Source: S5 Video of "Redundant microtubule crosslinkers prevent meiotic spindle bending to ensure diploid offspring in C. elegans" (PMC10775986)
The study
The authors remove microtubule-binding proteins, singly or in combination, from C. elegans worms and film the female meiotic spindle in embryos inside the living, anaesthetised mother, to test what these proteins do in anaphase.

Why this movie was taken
It shows a double loss of two kinesins. The strain carries bmk-1(ok391), a deletion of the C-terminal half of the kinesin-5 BMK-1, and KLP-19 (kinesin-4) tagged with a degron and degraded by overnight auxin treatment. GFP::tubulin (green) marks microtubules; mCherry::H2B (red) marks chromosomes. Single panel, one focal plane, spinning disk confocal, focus adjusted by hand. The methods give 5 s between image pairs; the frames seen show no clock or scale bar. Pixel size is 46 or 65 nm depending on the camera, not stated for this file. The caption does not say whether this is meiosis I or II.

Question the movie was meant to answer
How do the spindle and chromosomes behave during anaphase when both kinesins are depleted?

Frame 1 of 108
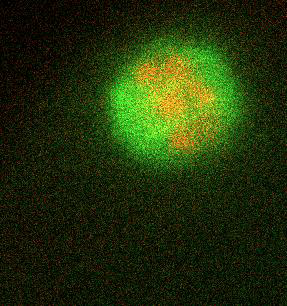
The oocyte of C. elegans builds its meiotic spindle without centrosomes: microtubules assemble around the chromosomes, and motors and crosslinkers sort them into two poles. From other work, the spindle normally shortens and rotates end-on to the cortex before anaphase [PMC7571700]. Separase then releases cohesion, the chromosomes part, and the central spindle between them elongates, sending one set toward a polar body. Kinesin-5 can crosslink and slide antiparallel microtubules, driving or braking elongation, though worm BMK-1 is not essential. KLP-19 sits in the ring complexes around the chromosomes and later in the central spindle. Removing both asks whether anaphase can still separate chromosomes and keep the central spindle intact.

Here the spindle appears to be in metaphase or on the verge of anaphase. GFP::tubulin fills a compact, almost round body, with no elongated midzone, and mCherry::H2B forms several loose clumps in an oblique band across it, with microtubules on both flanks. No two separated chromosome sets are evident. The body is slightly longer from flank to flank, probably pole to pole, and lies close to the edge of the cytoplasmic tubulin background, probably the cortex. A control spindle filmed in the same study starts equally rounded, so the shape itself does not point to the motor losses. The scattered clumps could hint at imperfect alignment, but chromosomes at different depths would look similar in this blurred plane.

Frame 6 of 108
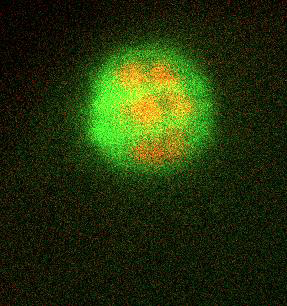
The chromosomes now look like ordered pairs rather than the scattered clumps I described before. mCherry::H2B resolves into about three two-lobed units stacked across the spindle, each pointing roughly from one microtubule-rich flank to the other. These are probably homologs (meiosis I) or sister chromatids (meiosis II) facing opposite poles, in late metaphase or very early anaphase; other chromosomes may lie outside this plane. So kinesin-5 function and KLP-19 are apparently not strictly needed to orient these pairs.

Over about 25 s at the stated interval, the partners do not clearly move apart. The gap in the middle pair becomes easier to see, but its lobes stay about equally spaced, so this could be sharper focus or a slight turn as much as the start of separation. The spindle keeps its compact, rounded shape and shifts as a unit, probably because the mother or embryo moved. GFP::tubulin grows brighter on one flank, which focus or tilt could explain without microtubule assembly.

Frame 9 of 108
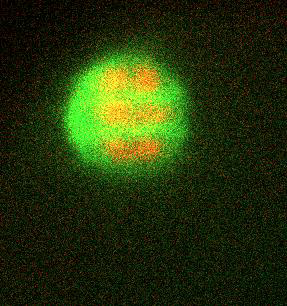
The spindle still holds its chromosome pairs together, and they now sit in better register, as expected of a metaphase spindle waiting for cohesion to be cut. Over about 15 s, the three mCherry::H2B pairs go from an oblique, unevenly tilted stack to nearly parallel pairs, with each pair's two lobes facing opposite microtubule-rich flanks. The middle and lower pairs swing the same way as the stack straightens, so a small turn of the whole spindle probably explains much of this. The upper pair turns less, leaving room for its own adjustment or a focus change.

Partner spacing barely changes and the spindle stays about as wide, so anaphase separation is not yet evident. GFP::tubulin now shows clearer lanes between neighbouring pairs. These are probably the lateral bundles known to run alongside chromosomes in worm oocytes, and they suggest that bipolar microtubule organisation persists despite both kinesin losses, though sharper focus could have revealed lanes already there.

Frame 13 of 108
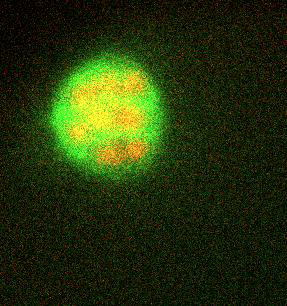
The spindle has probably begun to shorten from pole to pole, as worm oocyte spindles do before anaphase, while its chromosomes still hold together. Over about 20 s, the GFP::tubulin body loses nearly a tenth of its length along the microtubule lanes, whereas its width across them stays the same or grows slightly, so the outline becomes round. A tilt of the poles out of the plane would foreshorten it too, but microtubule lanes remain traceable across part of the spindle, so its axis still lies largely in view.

mCherry::H2B also spreads toward one flank. The upper pair gains an extra mass on that side, and a small separate body appears near that flank by the end, with little sign of having travelled there from a visible pair. A worm oocyte has six bivalents in meiosis I, or six sister pairs in meiosis II, so these are probably other chromosomes brought into focus as the spindle rolls or shifts in depth. A chromosome slipping out of alignment without KLP-19 could also explain the isolated body, but one plane cannot show this. The lower pair's lobes lie no farther apart than before, so separation has not begun.

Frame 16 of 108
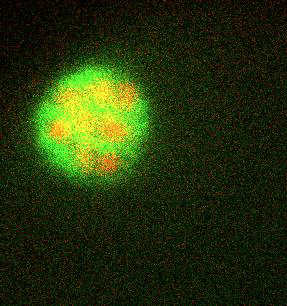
The spindle turns within the plane of view as one connected body, and the turn brings its pole-to-pole axis closer to end-on at the cortex. Over about 15 s at the stated interval, the microtubule lanes and the lines joining neighbouring mCherry::H2B masses swing the same way by roughly 15 to 20 degrees while the whole spindle drifts. The edge of the cytoplasmic tubulin background, probably the cortex, lies just beyond one side and does not turn with it. In worm oocytes the spindle normally rotates from parallel to perpendicular before anaphase, a turn attributed to dynein [PMC7571700], so this is probably that rotation, apparently possible with both kinesins impaired; nothing here reports dynein.

The body near one flank persists and looks more distinct, so it is probably a real chromosome. It lies only slightly farther from the central chromosomes, too little to call separation. The lower partners stay close, although one fades, probably leaving focus. GFP::tubulin still shows lanes across the spindle, so its axis remains largely in plane, and the body is only a few per cent shorter than at the start of this interval.

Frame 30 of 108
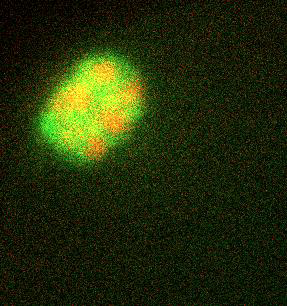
The spindle keeps shortening from pole to pole and finishes turning toward the cortex, the usual prelude to anaphase in worm oocytes. Over about 70 s at the stated interval, the GFP::tubulin body changes from nearly round to an oblique oval. Its microtubule lanes swing by roughly another 20 to 25 degrees within the first 20 s or so, until the short axis points toward the cortex, and then hold that direction. The body loses about a fifth of its length along this axis while the other axis barely changes; most of the loss comes in the first 45 s. Early lanes run along the short axis, so this is the pole axis, and microtubules there are probably being lost or reorganised: the tubulin margin beyond the chromosomes halves and total spindle tubulin signal falls by about a quarter.

The mCherry::H2B masses now sit close to the spindle edge, especially on one flank, with a microtubule-rich lane between them and the opposite group. Chromosomes reaching shrinking poles would look like this, and the two groups are not clearly farther apart. Several masses also fade and return, as expected when chromosomes cross the focal plane, so I would not yet call this segregation.

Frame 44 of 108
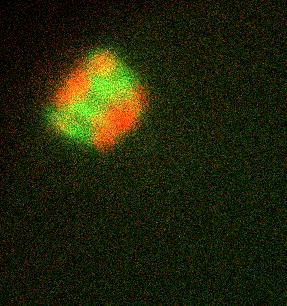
The spindle has probably entered anaphase: its chromosomes now form two facing sets that part while the spindle itself is still getting shorter. Over about 70 s at the stated interval, the mCherry::H2B masses gather into two rough rows, and the spacing between rows, flat before, grows gradually by roughly a third, with the central masses alone gaining about a fifth. The spindle shifts little, so tilt alone explains it less well, although a focus change may sharpen the rows. This supports the short axis as the pole-to-pole axis.

Meanwhile the GFP::tubulin body loses another fifth or so of its length along that axis and nearly half its signal. Little tubulin remains outside either row; most lies between them. Chromosomes moving apart as the poles shrink toward them is the behaviour called anaphase A in worm oocytes. Poleward microtubules have probably been lost, leaving those between the sets to become the central spindle. Initial separation therefore apparently proceeds without full BMK-1 and KLP-19 function. The spindle as a whole has not begun to elongate, so whether this midzone can push the sets far apart remains open.

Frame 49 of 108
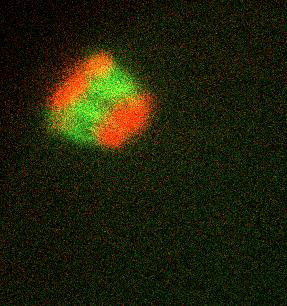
The spindle is now in anaphase, and its chromosome sets keep moving apart as the central spindle between them spans a wider gap. Over about 25 s at the stated interval, the spacing between the centres of the two mCherry::H2B sets grows steadily by roughly a quarter. Their outer faces spread too, by about a tenth, and GFP::tubulin still fills the gap with almost none beyond either set. With so few microtubules poleward, the push probably comes from between the chromosomes, by microtubule sliding or growth as described for worm oocytes [PMC5684144]. So this first elongation apparently proceeds without full BMK-1 and KLP-19 function, although some undegraded KLP-19 could remain.

Each set also tightens into a more continuous band, perhaps because chromosomes gather at a common front, though sharper focus would help. The tubulin forms bundles around a dimmer centre, with no visible break in the midzone. Faint H2B at one side of the midzone could be a lagging chromosome or out-of-focus signal.

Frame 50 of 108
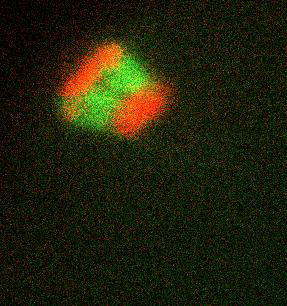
The anaphase spindle stays connected while it drifts as a whole, and its chromosome sets are probably still moving apart. Over one interval, about 5 s as stated, both mCherry::H2B sets shift in the same direction, most simply because the embryo or mother moved. The set on the far side of the midzone moves slightly further, widening the spacing by perhaps 5 to 10%. That fits continued elongation, but a small turn or refocusing during the drift could account for it, so I would not infer a faster rate.

GFP::tubulin still bridges the sets as broad bundles on both sides of a dimmer lane, so the midzone survives this movement without visible breakage. The faint H2B I noted beside the midzone is now a more distinct patch near the end of one set, just behind its front. It is probably a chromosome of that set that lags slightly or lies partly out of focus, not one stranded midway.

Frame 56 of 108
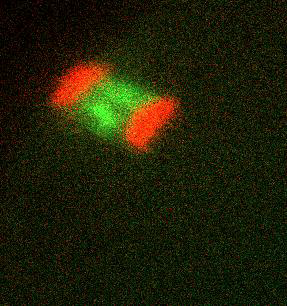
The central spindle is elongating and carrying the chromosome sets apart. Over about 30 s at the stated interval, the spacing between the mCherry::H2B sets grows by roughly a third, in fairly even steps, while the axis turns by about 10 degrees. This is too sustained to be only the drift or refocusing I allowed for earlier. Anaphase can therefore apparently keep lengthening its midzone with both kinesins impaired. In one control movie from the same study a similar widening took about twice as many frames, so nothing here suggests slowing, though one oocyte of each kind cannot establish a faster rate.

The spindle also narrows as it lengthens. GFP::tubulin remains between the sets as bundles flanking a dimmer lane, one with a bright stretch in mid-span, perhaps where antiparallel microtubules overlap. Sliding, probably with growth, would thin and stretch such bundles, and other crosslinkers presumably keep them joined. The H2B patch that trailed one set fades within the first 10 to 15 s; that chromosome may have joined its set or left the focal plane.

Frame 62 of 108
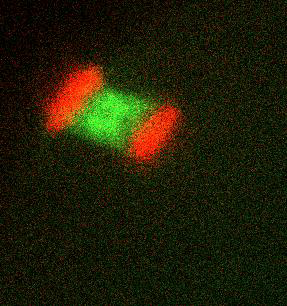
The central spindle keeps the two chromosome sets apart and probably still lengthens, but less than before. Over about 30 s at the stated interval, the spacing between the mCherry::H2B sets grows by only about a tenth, unevenly, against about a third over the preceding 30 s. Elongation may be slowing, although a spindle tilting out of the plane would look shorter than it is.

The set on one side becomes longer and straighter as faint H2B at one end strengthens and joins the band. That is probably a chromosome coming into focus, perhaps the laggard that faded earlier, so it need not have been left behind.

The GFP::tubulin bundles first flank a dim lane, which then fills until they form one broad, central mass by the end. Bundles could be drawing together, but a plane moving from the middle of a hollow array toward its wall would look the same. The midzone remains continuous, although its signal thins toward one set.

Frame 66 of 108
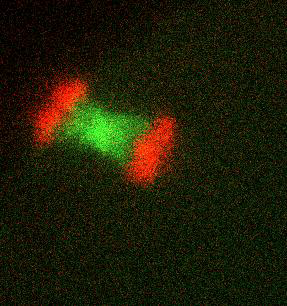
The central spindle is still lengthening, so the slowdown I suggested last time looks less likely to be a lasting stall. Over about 20 s at the stated interval, the spacing between the mCherry::H2B sets grows by roughly a sixth in same-direction steps, with midzone GFP::tubulin unbroken. The last step is the largest, but the set on one side dims then while the other sharpens, so tilt or refocusing may contribute.

GFP::tubulin becomes concentrated in a band across mid-span and thins toward both sets, more clearly by the end. Sliding that shrinks an antiparallel overlap, or loss of microtubules near the chromosomes, could produce this; other crosslinkers presumably hold the overlap without full BMK-1 and KLP-19 function.

The two sets also become less parallel, as one swings by perhaps 10 to 15 degrees. The midzone may be pushing unevenly across its width, or that set's chromosomes may lie at changing depths.

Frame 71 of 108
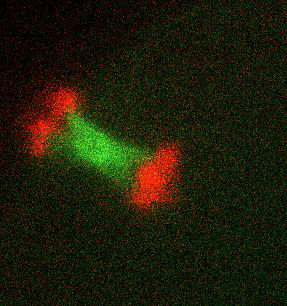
The central spindle lengthens steadily, with no sign of a stall. Over about 25 s at the stated interval, the spacing between the mCherry::H2B sets grows by about a sixth to a fifth in same-direction steps, and the axis turns by several degrees. GFP::tubulin narrows into an unbroken, slightly waisted bundle, as expected if microtubules slide apart, with or without growth, while remaining crosslinkers hold them together.

The mid-span tubulin band I described last time becomes less sharp and spreads along the axis by the end, so it is weak evidence for a shrinking overlap.

The set nearer the fall-off in cytoplasmic tubulin background, probably the cortical one, dims and opens into two chromosome masses. The brighter tubulin tapers toward one mass, with only faint signal reaching the other. Uneven pushing or weaker lateral cohesion could spread the set, but focus passing between chromosomes would also open a gap; its partner remains mostly continuous.

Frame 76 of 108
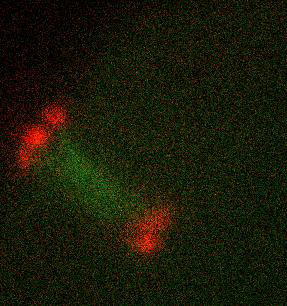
The central spindle is still lengthening, and the midzone's sudden fading at the end is better explained by leaving focus than by microtubule loss. Over about 25 s at the stated interval, the spacing between the mCherry::H2B sets grows by about a quarter, most in the last two steps, and the axis turns by roughly 10 degrees. Meanwhile midzone GFP::tubulin fades to about a third, from a bright bundle to a faint, diffuse but still continuous band, most steeply in the last two steps. In those same steps the inner chromosome set also loses about half its H2B signal, and chromosomes cannot disassemble, so that half of the spindle is probably dipping out of the focal plane. Stretching would dilute the bundle further, and some depolymerisation cannot be excluded. The spindle shows no snap or sudden recoil of chromosomes, so the midzone still holds and elongates with both kinesins impaired.

The presumed cortical set resolves into two or three masses, and its gap has narrowed by the end. Progressive splitting of that set, which I raised last time, now looks less likely than focus passing between chromosomes.

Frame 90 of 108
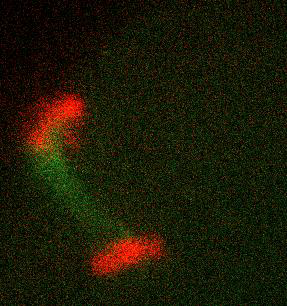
The central spindle stays intact and bends late in its elongation. Midzone GFP::tubulin is bright again within about 15 s, as expected if it had only left focus. Over about 70 s at the stated interval, the spacing between the mCherry::H2B sets falls by nearly a tenth until about frame 83, then regains that loss, ending only a few per cent above the start. The axis turns by roughly 20 degrees, so tilt may hide some elongation.

The midzone bows gradually from about frame 82 until frame 87 and then holds its curve, with its brighter half toward the presumed cortical set. A midzone pushing against a set held at the cortex could buckle like this, but cytoplasmic movement or cortical contraction during polar body formation could also bend it. In this study's control movie the late midzone bows by a similar fraction of its length, so bending alone is not a sign of the missing kinesins. The control also pinches to a tighter waist than is evident here, though one plane may hide a waist.

Between frames 88 and 90 tubulin dims sharply while both sets remain bright. That may mark real disassembly, but much of it comes within a single 5 s step, which suits a curved bundle slipping out of focus. The cortical set is now bent into a hook, with microtubules meeting mainly one end.

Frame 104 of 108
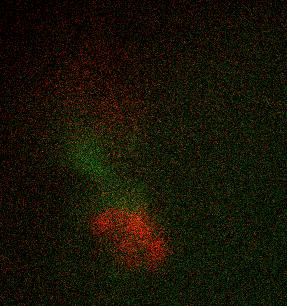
The anaphase spindle still has a central spindle linking its two chromosome sets, but it now runs obliquely through depth, so its ends no longer share one focal plane. Over about 70 s at the stated interval, the sets widen by a few per cent in the first 10 s; then the inner mCherry::H2B set fades while the cortical set stays sharp, and returns as the cortical set blurs out. GFP::tubulin follows the same pattern: it is bright beside the cortical set through most of the first 45 s, then reappears as a thin bundle reaching the inner set. The disassembly I suggested at frame 90 therefore looks unlikely to be extensive, and elongation after the first steps cannot be measured.

The cortical set briefly resolves into separate masses around a curve, so its hook is probably a chromosome plate seen obliquely. The inner set returns broader and differently tilted, perhaps turning or seen at another depth. Tubulin gathered near the cortical set could reflect midzone compaction during polar body formation; the control spindle in this study ends with a similar cap. No membrane or completed extrusion is visible here.

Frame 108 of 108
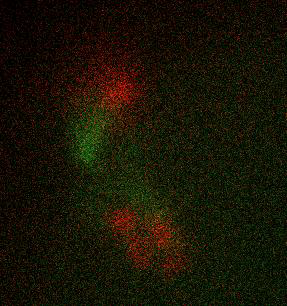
The oocyte ends the movie in late anaphase, with two well-separated chromosome sets and a bent central spindle still spanning much of the gap. Over about 20 s at the stated interval, the cortical mCherry::H2B set sharpens as the inner set fades, then the inner set returns within one interval. That reversal is a focus change, not chromosome movement. Both sets are visible at the end. GFP::tubulin runs as a brighter segment beside the cortical set, then more faintly at an angle toward the inner one, which supports a bowed midzone tilted through depth.

The inner set now resolves into about four masses, probably individual chromosomes in a broad plate seen obliquely, so they need not be dispersing.

Segregation and substantial elongation therefore apparently proceed with both kinesins impaired, probably through remaining sliding activity and microtubule growth. Late bowing and tubulin gathered beside the cortical set also occur in this study's control movie, so neither looks specific to this double loss. Whether the rate is abnormal needs more oocytes, and polar body extrusion is not seen.

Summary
The worm oocyte segregates chromosomes with an acentrosomal spindle: microtubules first align the chromosomes, then those between the parted sets form a central spindle that probably pushes them apart. Times assume 5 s per frame. From 0 to about 75 s (frames 1-16) the spindle is metaphase-like, with paired H2B masses in a rounded tubulin body that already shortens slowly along its pole axis. The axis turns by about 55 degrees in all, mostly between 60 and 95 s (frames 13-20), toward end-on at the cortex. By about 145 s (frame 30) the pole axis has lost about a third of its starting length. It shortens further as two facing sets part by about 215 s (frame 44), with little tubulin left poleward of them. Between about 245 and 350 s (frames 50-71) their spacing grows roughly 2-fold while the midzone narrows into an unbroken bundle. After frame 76 elongation is harder to follow because the spindle tilts and focus changes. From about 405 s (frame 82) the midzone bows. The in-plane spacing peaks near 455 s (frame 92) at about 2.7 times that at frame 50; at 535 s (frame 108) it is about 2.5 times, with a bent, faint midzone still linking the sets.

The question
The movie answers partly. With BMK-1 truncated and KLP-19 targeted for degradation, this oocyte still orients chromosome pairs (frames 6-9), shortens and turns its spindle (frames 1-30), parts the chromosomes (frames 30-44) and elongates its central spindle substantially (frames 44-76) without visible midzone rupture. The study's control movie shortens by a similar amount. Its sets then separate more slowly: they take about 30 frames for a widening that takes about 18 here, and reach roughly three quarters of the final in-plane distance. That assumes equal scale, which similar chromosome spacing supports, and equal frame interval. One oocyte of each kind shows no slowing but cannot establish a faster rate. Neither kinesin therefore appears strictly required for separation, although residual KLP-19 or BMK-1 fragment activity is possible. I saw no clear stranded chromosome, but one plane could miss one, and polar body extrusion is not visible.

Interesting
1. The midzone bows late (frames 82-108). It may keep pushing against a cortically held set, or cortical contraction could bend it. The control bows by a similar fraction of its length, so loss of stiffness without the kinesins is not needed. The control also pinches to a tighter waist and its sets become unlinked, while here a link persists to the end. Bending: fairly sure; difference in pinching: low confidence. Test with z-stacks and a membrane marker in controls, single and double depletions, and by laser-cutting the midzone.

2. Separation looks faster and longer here than in the one control. BMK-1 might normally restrain sliding: in the mitotic embryo its depletion speeds chromosome segregation, whereas KLP-19 depletion slows it [PMC10634869]. Low confidence, because tilt, oocyte variation or frame timing could explain it. Test by measuring many oocytes of each genotype in three dimensions.

3. Early anaphase tubulin forms bundles around a dim lane (frames 49-56), which later becomes one mass. A hollow midzone may coalesce as it elongates, perhaps through crosslinkers such as SPD-1 (PRC1). Moderate confidence in the lane, low in coalescence. Test with electron tomography at staged times and by depleting SPD-1.

